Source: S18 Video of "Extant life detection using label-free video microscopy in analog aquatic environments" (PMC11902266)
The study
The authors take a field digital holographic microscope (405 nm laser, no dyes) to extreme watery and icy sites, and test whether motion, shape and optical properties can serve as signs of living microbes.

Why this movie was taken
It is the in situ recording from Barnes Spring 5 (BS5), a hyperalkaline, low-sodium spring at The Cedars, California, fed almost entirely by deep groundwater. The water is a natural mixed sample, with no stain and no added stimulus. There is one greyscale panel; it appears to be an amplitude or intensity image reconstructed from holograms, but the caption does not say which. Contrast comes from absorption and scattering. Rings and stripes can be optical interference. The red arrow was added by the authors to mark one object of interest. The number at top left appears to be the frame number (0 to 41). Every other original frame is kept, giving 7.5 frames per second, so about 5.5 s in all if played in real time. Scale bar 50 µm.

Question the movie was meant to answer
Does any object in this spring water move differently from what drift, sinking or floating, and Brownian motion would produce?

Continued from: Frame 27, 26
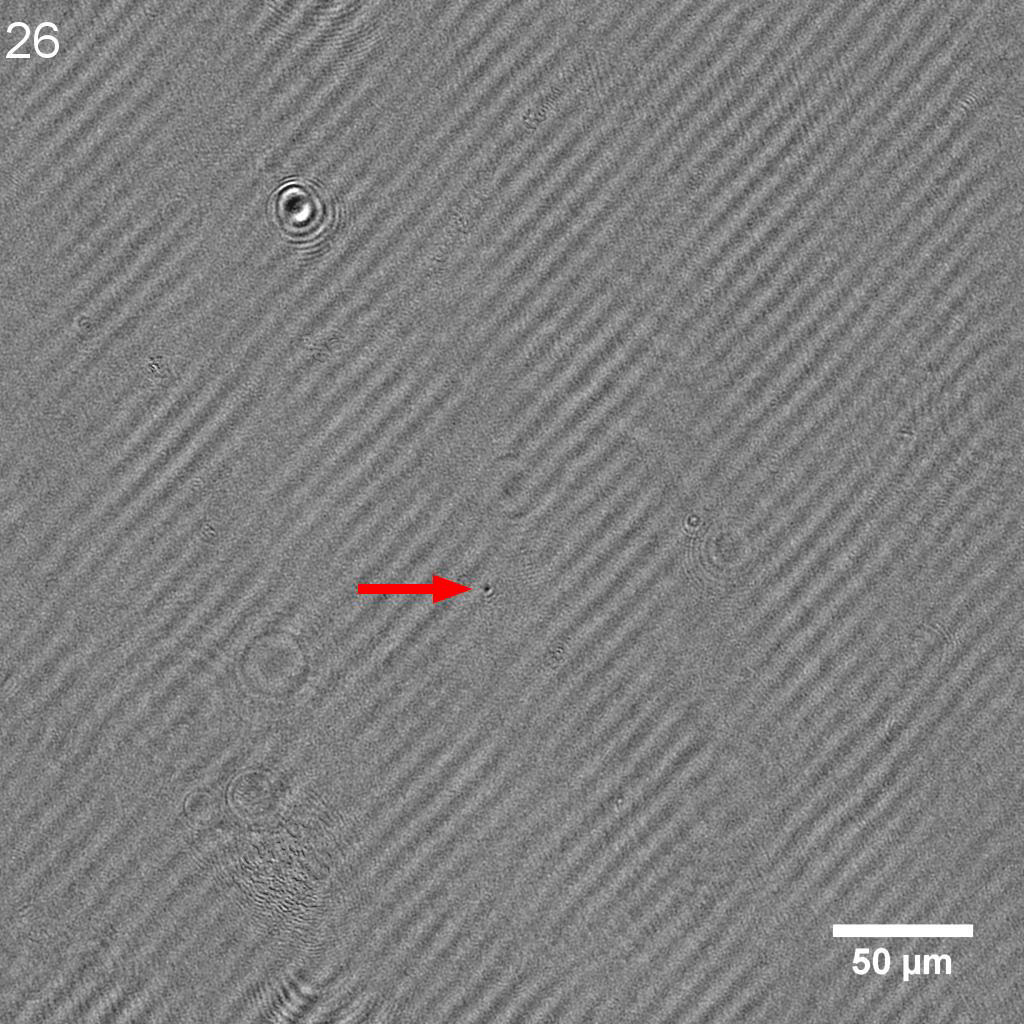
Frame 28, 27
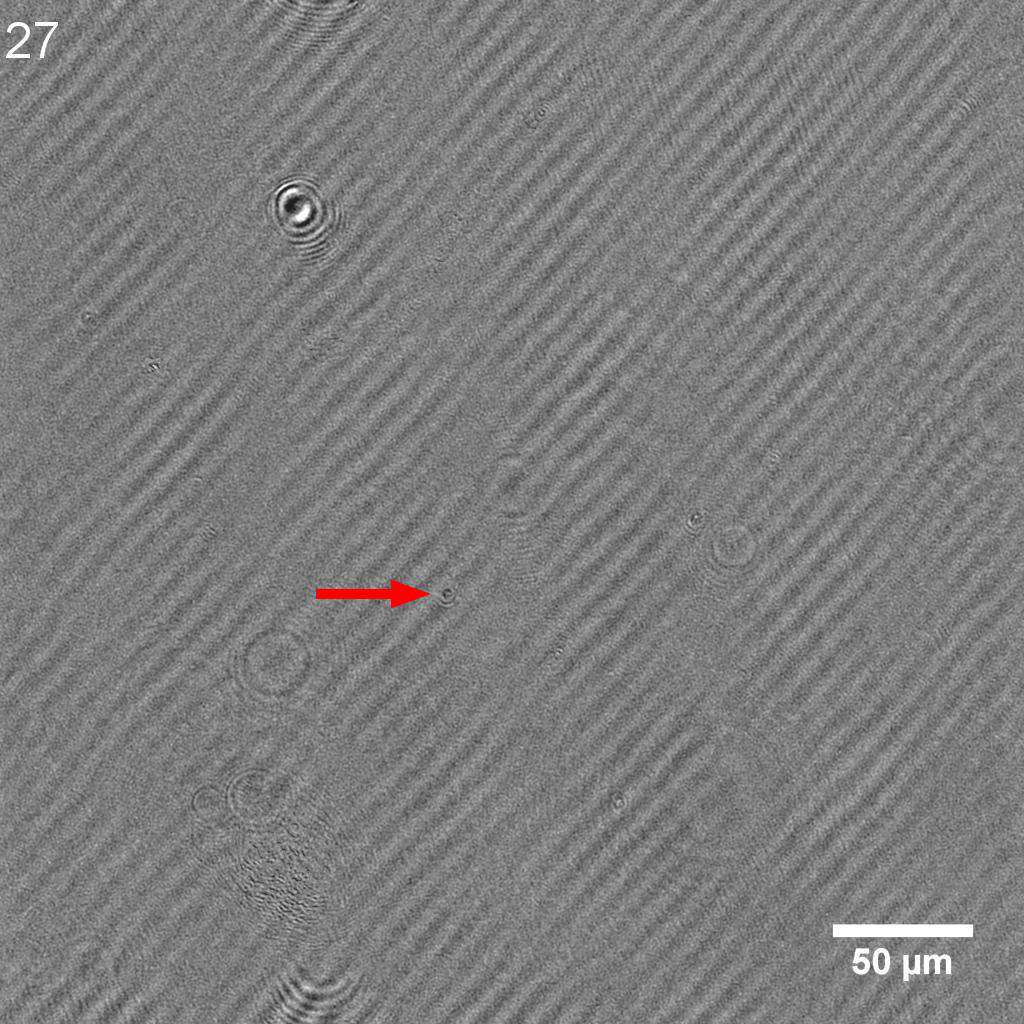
The cell keeps swimming on the same run, about 0.8–0.9 s after its fourth reversal, with no new motor switch. It covers about 14 µm almost straight left (roughly 105 µm/s), while nearby free rings drift only about 1–2 µm, mainly rightward. Its propulsion therefore still outpaces the flow and works against it.

This step recovers part of the speed lost in the one before, so that slowing was brief and does not indicate steadily fading thrust. Small changes in thrust or tilt, or position error, could produce such variation. The path also straightens: continued turning at the earlier rate would have carried the cell distinctly upward. This weakens my suggestion of steady curving from an off-axis flagellum or a surface, and leaves brief steering or rotational diffusion plausible.

The cell's spot opens into a small ring while free rings keep their size, so the cell is probably swimming out of the focal plane again, by roughly 15 µm.

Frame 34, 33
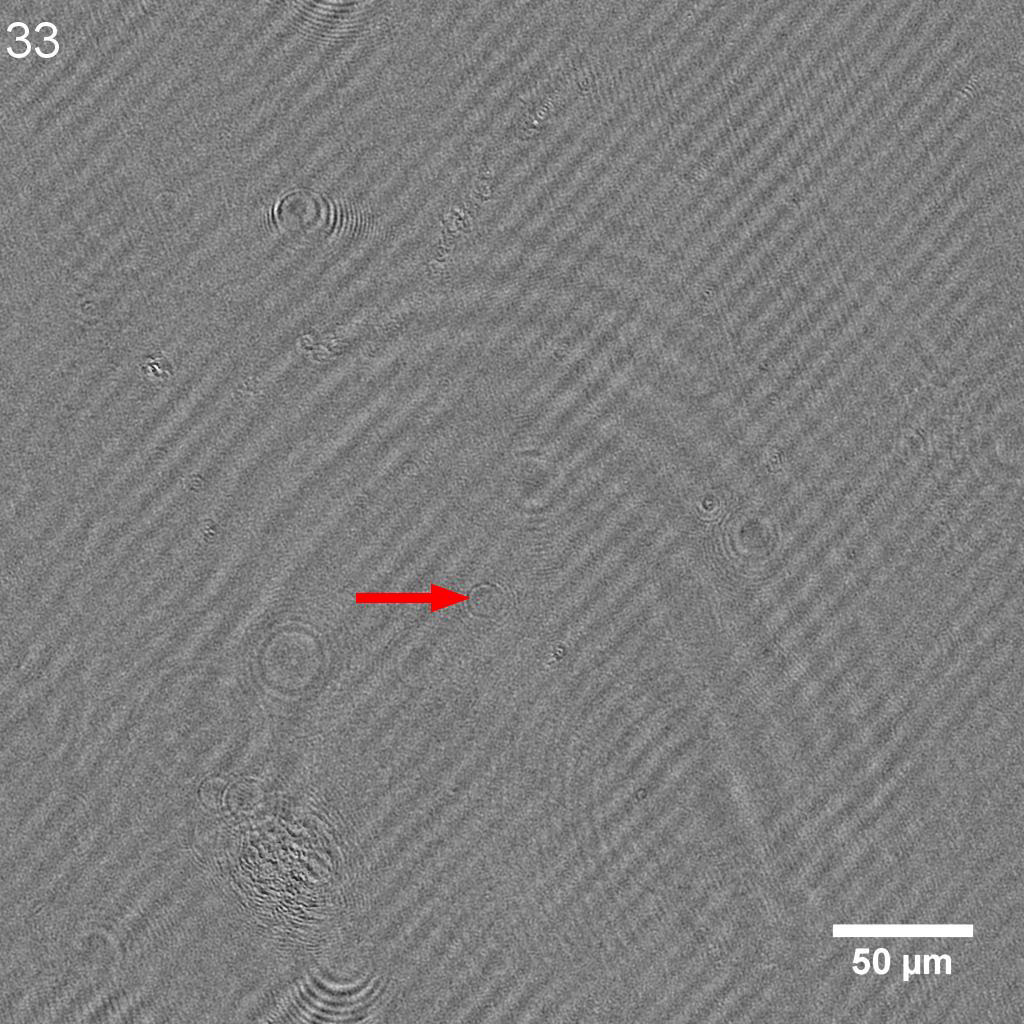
The cell probably reverses a fifth time, then turns steeply into depth. It nets only about 4–6 µm leftward between clocks 27 and 28, then goes back about 9 µm rightward, consistent with a motor switch partway through the first interval. The preceding run lasted roughly 0.9 s, keeping switching irregular.

The new run's sideways steps shrink from about 9 to 6, 3 and 2 µm and stay small. Free rings drift about 1–1.5 µm per frame, mainly rightward, so sideways motion alone would no longer separate the cell from passive transport.

The cell's spot meanwhile opens into a widening, fading ring while free rings keep their size, so the cell itself is leaving the focal plane. Its ring pattern puts it within about 10 µm of focus at clock 30 and roughly 50 µm away by clock 33, or about 15 µm per frame (110 µm/s, if the sample refracts light like water). A dense mineral grain of its size should sink only a few micrometres per second. The cell therefore keeps near-full thrust and swims nearly along the line of sight; a pause or weakened propulsion does not fit, although up and down cannot be told apart.

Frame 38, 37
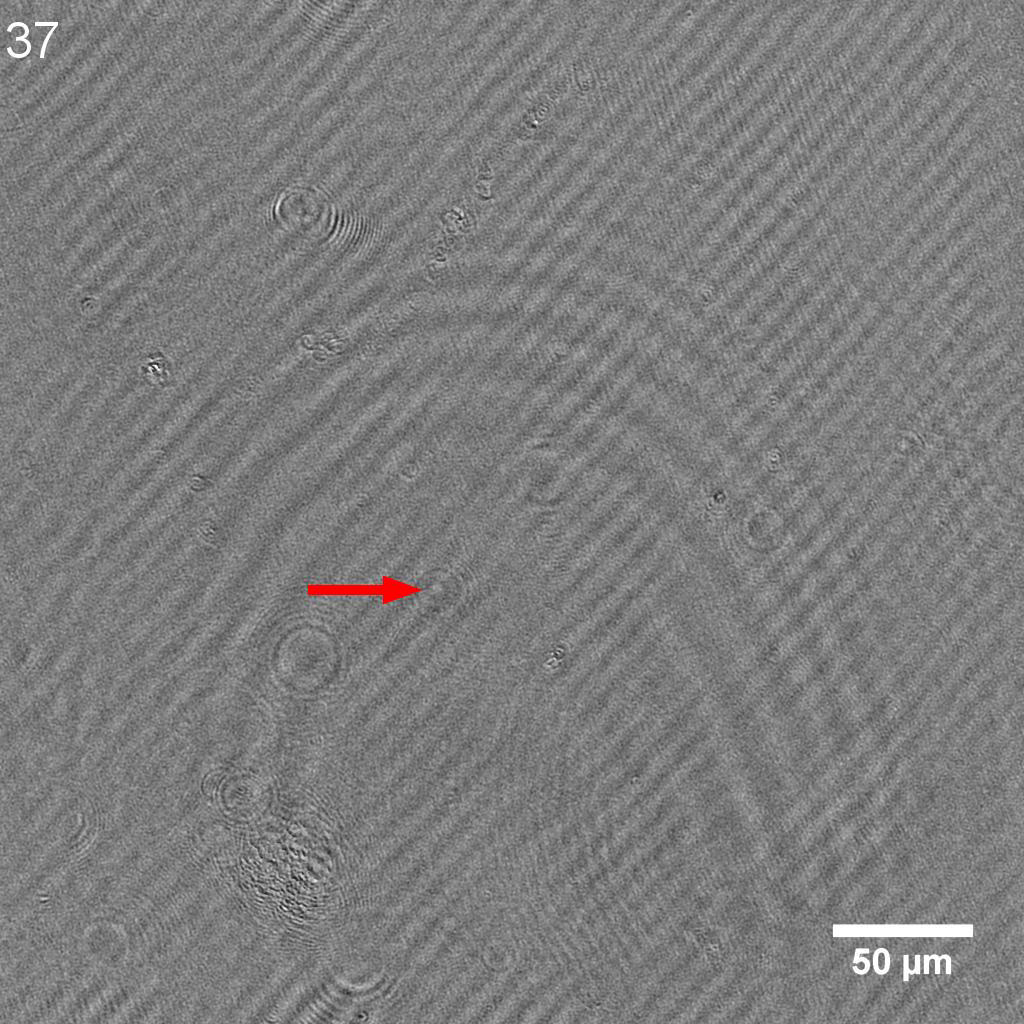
The cell swims on into depth and then levels out, so the earlier fading of its sideways motion was a change of direction, not a loss of power. It moves about 4 µm downward, then about 5 µm leftward, while its ring pattern places it some 30 µm further from focus, reaching about 80 µm. Depth then holds near 80–85 µm as it covers about 9 µm left in one frame (70 µm/s) and another 7 µm mainly upward. Free rings drift about 1–1.5 µm per frame, chiefly rightward, and keep their size, while attached clumps stay put, so the cell gains its leftward distance against the flow.

A sixth reversal is possible but unproven: the heading swings from rightward through downward and leftward to upward, without retracing its path. The steady gain in depth, with no return, favours a steep swim that levels out, although a motor switch with reorientation or a tight turn could contribute. The small sideways steps make their headings uncertain.

Sustained swimming shows that usable motor energy remains, without identifying the driving ion.

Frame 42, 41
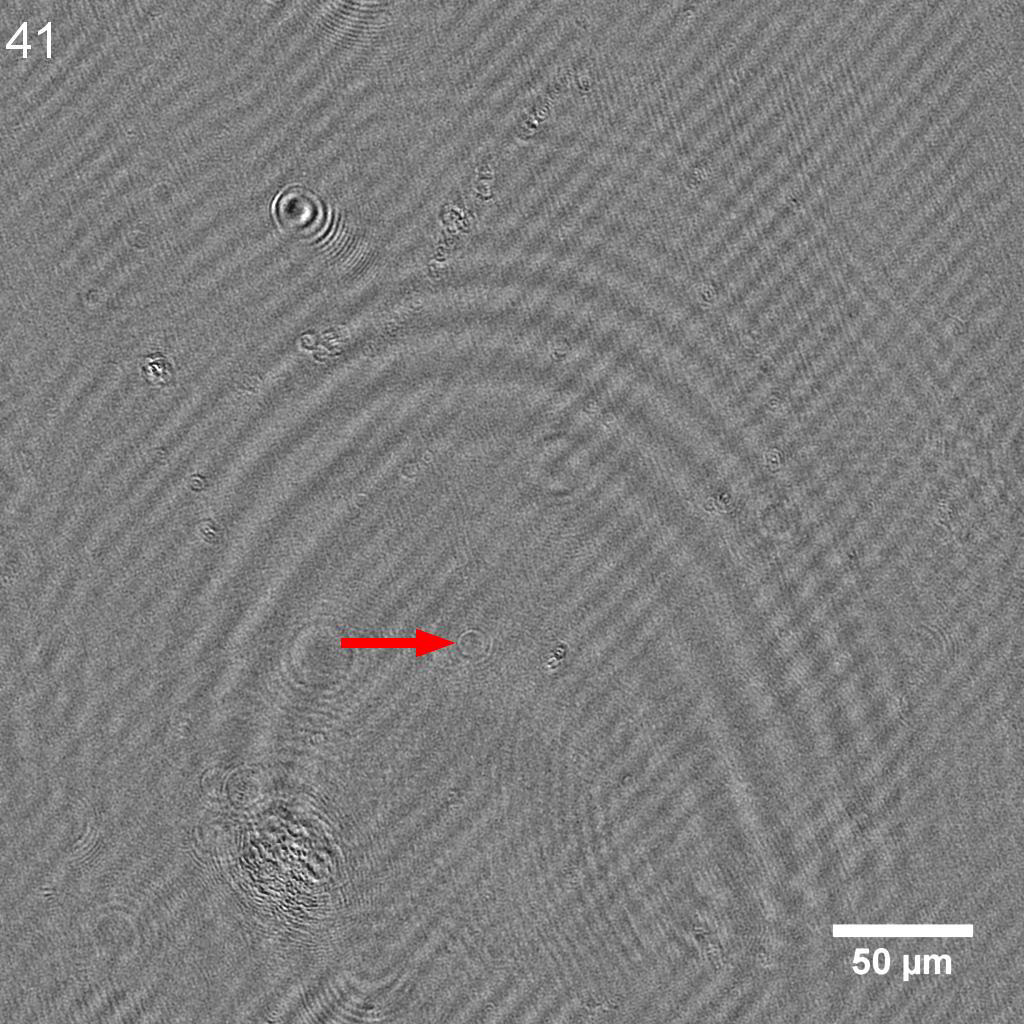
The cell probably switches its motor again, so it is still actively steering as the recording ends. It moves only about 1–3 µm between clocks 37 and 38, then swims about 11 µm down and rightward (roughly 85 µm/s), followed by steps of about 8 and 5 µm that end nearly straight down. Its depth course turns at the same time: after moving away from the focal plane it comes back, from about 84 to 57 µm. This near-standstill, with both sideways and depth motion turned back, fits a reversal partway through the interval better than the smooth looping I suggested, though a very tight turn remains possible.

Nearby free rings drift only about 1 µm per frame, rightward and slightly upward, so flow cannot explain the cell's roughly 20 µm of sideways travel. The cell's ring becomes clearer and smaller as it nears focus, by very roughly 7–9 µm per frame, so its shrinking sideways steps partly reflect swimming in depth; some loss of thrust remains possible.

Across the recording, repeated runs and reversals answer the motility question: this is very probably a living swimmer. Its identity and driving ion remain unknown.

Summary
This alkaline, groundwater-fed spring holds at least one cell that very probably powers its own swimming. A small swimmer feels almost no inertia, so each reversal requires its propulsion to change direction. In bacteria this is usually a flagellar motor switching rotation; here no flagellum is resolved.

From clock 0 to 4 the cell ran about 60 µm, then turned back by 5. It reversed again near clocks 12, 15–16, 20–21 and 27–28, after runs of roughly 0.5–1 s, often covering 10–18 µm per frame (75–140 µm/s if played in real time). From clocks 28 to 33 its sideways motion faded because it turned steeply into depth: its ring pattern puts it within about 10 µm of focus at clock 30 and some 80 µm away by 35. It levelled out by 37 and probably switched again before 41, coming back toward the focal plane.

Adding the sideways steps gives a little over 400 µm of path, yet the cell ended only about 38 µm from its start. Meanwhile free particles drifted steadily rightward and attached clumps stayed put. The cell's identity and driving ion remain unknown.

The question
Yes. The movie answers this clearly for the arrowed object, which is very probably a living swimmer. Free rings share one slow drift, about 50 µm over the whole recording, or 1–2 µm per frame, and Brownian motion should add only about half a micrometre per frame. The cell takes steps several times larger, reverses, and swims against the drift (clocks 13–14 and 24–27). Sinking or floating cannot supply the repeated changes of direction at clocks 5, 12–13, 15–16, 20–21 and 27–28. Clocks 28–33 look passive in the image plane alone, but the cell's ring widens while free rings keep their size, so it was swimming in depth at about 110 µm/s, far too fast for a grain of its size to sink. The comparison with drifters does not depend on playback speed. Depths are approximate, assume a water-like sample and do not distinguish up from down; species and abundance remain unanswered.

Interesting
1. The cell sustains fast swimming where protons and sodium are both scarce, so it probably maintains a usable ion gradient. Residual sodium, potassium (PMC3457975) or calcium and magnesium (PMC4726428) could drive it, and these waters are calcium-rich. Serpentinimonas, isolated from Barnes Springs including BS5, is a motile rod 1–3 µm long with one polar flagellum, growing best at pH 11 with little or no salt (PMC8513617); it would fit but is only a candidate. Confidence in the motility is high, in any ion or species low. Test by varying sodium, potassium and calcium, adding sodium-motor inhibitors such as phenamil, and sequencing stator genes.

2. Irregular reversals turn a long path into a small net displacement, which could serve local searching or keep a cell near a nutrient source. Confidence is high in repeated reversals, low in function. Upstream swimming also offset drift: relative to the moving water, the cell ended about 70 µm from its start. Test by tracking many cells in controlled hydrogen, oxygen or carbon gradients.

3. Sideways speed varies between and within runs, and tilt in depth explains part of it, including the apparent pause at clocks 28–33; push–pull differences or changing thrust may add to it. Confidence is high that depth motion contributes, low in the rest. The speed and roughly 3 µm spot also leave a tiny flagellate possible. Test with three-dimensional tracking from the raw holograms at higher frame rate, flagellar staining and single-cell sequencing.

